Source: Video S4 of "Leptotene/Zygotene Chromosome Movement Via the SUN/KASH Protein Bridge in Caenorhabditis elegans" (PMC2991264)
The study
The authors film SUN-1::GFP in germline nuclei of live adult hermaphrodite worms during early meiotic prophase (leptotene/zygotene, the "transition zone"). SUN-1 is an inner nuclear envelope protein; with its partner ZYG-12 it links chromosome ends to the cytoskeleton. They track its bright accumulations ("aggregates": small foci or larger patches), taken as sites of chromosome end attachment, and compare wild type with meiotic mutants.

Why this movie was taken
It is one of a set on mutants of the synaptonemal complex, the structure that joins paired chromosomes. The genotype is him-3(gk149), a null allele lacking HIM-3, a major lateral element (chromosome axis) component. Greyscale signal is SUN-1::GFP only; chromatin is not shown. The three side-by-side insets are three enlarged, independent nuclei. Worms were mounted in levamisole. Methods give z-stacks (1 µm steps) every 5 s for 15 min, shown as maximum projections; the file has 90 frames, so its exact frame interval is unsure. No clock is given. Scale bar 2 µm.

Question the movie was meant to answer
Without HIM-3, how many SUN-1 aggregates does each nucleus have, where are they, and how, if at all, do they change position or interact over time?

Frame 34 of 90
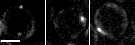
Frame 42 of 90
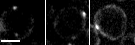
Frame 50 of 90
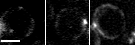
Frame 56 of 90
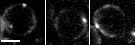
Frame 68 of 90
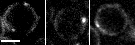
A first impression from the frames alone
Two foci in a neighbouring nucleus may become one. Seen: around frames 46-50 this neighbour shows two bright SUN-1 foci, roughly 0.7-0.8 µm apart in frames 49-50. In frame 51 the second looks weaker, and in frames 54-62 one bright focus remains. Inference: the two may have coalesced, which would be the only candidate meeting of distinct sites and would contradict the notes' conclusion that no sites interact without HIM-3. In other work, SUN-1 foci fuse and split in wild type, and him-3 mutants keep mainly the X-associated site, so two foci becoming one could be two X ends meeting. The crop edge is the main weakness: one focus may simply have left view, or the two may belong to different nuclei.

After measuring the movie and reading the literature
Two edge spots do not merge; one fades
Two bright chromosome-attachment spots really do appear at the cut edge of the picture, but in this one event they are not seen to come together: one dims while it stays about 0.8 µm from the other.

First, the limits: this is one event at a cropped edge, with one channel and no depth. Which nucleus owns each focus, and why one dims, cannot be tested here.

In early meiosis, chromosome ends held at the nuclear envelope by SUN-1 slide, meet and part. The source paper says fusion stops without the axis protein HIM-3. The first reader suspected an exception: two foci becoming one.

The two foci are real: two-spot fits win in 5 of 5 frames 47-51. The lower then dims, from amplitude 151 in frame 50 to 76 in 51, and is undetected in 52.

A meeting is not seen. Separation starts at 0.64 µm and is 0.85 µm just before the lower spot is lost. A dim spot is then fitted in 7 of 7 frames 53-59, 0.75-0.89 µm from the bright one. The same fit rejects a second spot in 12 of 14 later frames with one focus; the two exceptions (dBIC 15 and 35) are weaker than any of frames 53-59 (51-120). Without any model, the dim spot stands 8-34 grey levels proud, against 0-5 in all 14 controls. A synthetic dim spot was recovered in 9 of 9 trials at 0.45 µm or more, and in 0 of 6 closer than that. A real merging in the htp-1 movie is followed down to about 0.3 µm.

Some measurements go against me. Frame 52 shows one spot. In frames 60-63 a bright haze hides the answer, so the claim stops at frame 59. The remnant may be envelope signal rather than the original focus, though dispersal would not be fusion either.

Fading without a partner occurs in this film: the upper focus turns into a glow in frames 64-74 and is compact again in 76-78, and the first nucleus's top focus dims and returns. With 1 µm steps and maximum projection, leaving the imaged depth is a plausible cause, but inferred. Averaged outlines hint at two nuclei meeting at the upper spot, and Fig S4 shows foci on touching him-3 nuclei.

The paper already reports, citing this movie, that rare second aggregates do not fuse, and Fig 2A places all plotted him-3 nuclei at zero events. A later paper says only the X-associated aggregate forms in him-3. Nothing here contradicts them and nothing is new.

Verdict: two foci and dimming confirmed; coalescence not supported. A brief contact remains possible (about 4%), and the uncropped stack would decide it.

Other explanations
1. True coalescence in one nucleus (about 5%). For: two spots, then one in frame 52; unreadable 60-63. Against: no approach, dim spot in 7 of 7 frames 53-59, no intensity gain. Positive control, one event: visible merging in htp-1 (S5, inset 2, frames 9-24), fitted separation falling from 0.60-0.71 to about 0.3 µm.
2. Left through the crop edge (about 3%). Against: the lower spot moves inward, x 134 to about 128-131, while dimming.
3. Dim remnant is envelope texture and the focus itself dispersed (about 20%, also a no-fusion case). For: low prominence. Against: no such spot in 77-90, though by then the nucleus may have turned.
4. Two sites on two touching nuclei or on one nucleus, one changing depth (about 72% together; not separable). For two nuclei: averaged outlines converge at the upper spot, the lower lying inside one of them; adjacent foci on touching him-3 nuclei in Fig S4. For one nucleus: the paper reports rare two-site nuclei, and inset 1 has two sites.
5. Display scaling (unlikely): the third nucleus's peak stays within 184-221 in frames 48-52 while the lower spot halves.

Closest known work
Nearest: PMC2991264 (source; opened by passage): same movie and genotype; two aggregates are rare and do not fuse. My measurement agrees; nothing is left as new.
PMC3591285 (opened by passage): in him-3(gk149) only the X-chromosomal aggregate forms; fixed tissue, no fusion tracking.
PMC3158051 (opened by passage): cites him-3 as defective for autosomal aggregates; chromosome painting, not live SUN-1.
PMC3649994 (opened by passage): SUN-1::GFP filmed with the same parameters; frequent fusion in wild type, fewer in spd-3; no him-3 films in the passages read.

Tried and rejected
Summed intensity as a conservation test: rejected, the upper focus is still entering the crop. Search for the same neighbour in the other insets by spatiotemporal correlation: best six hits of each strip were only itself and near shifts, so no full view found. Frame 52 alone as evidence of fusion: rejected, the dim spot is back in 53. My earlier statement that the second spot is 'clear again' in frame 62: withdrawn, prominence is 0. Searches found no live him-3 fusion report.

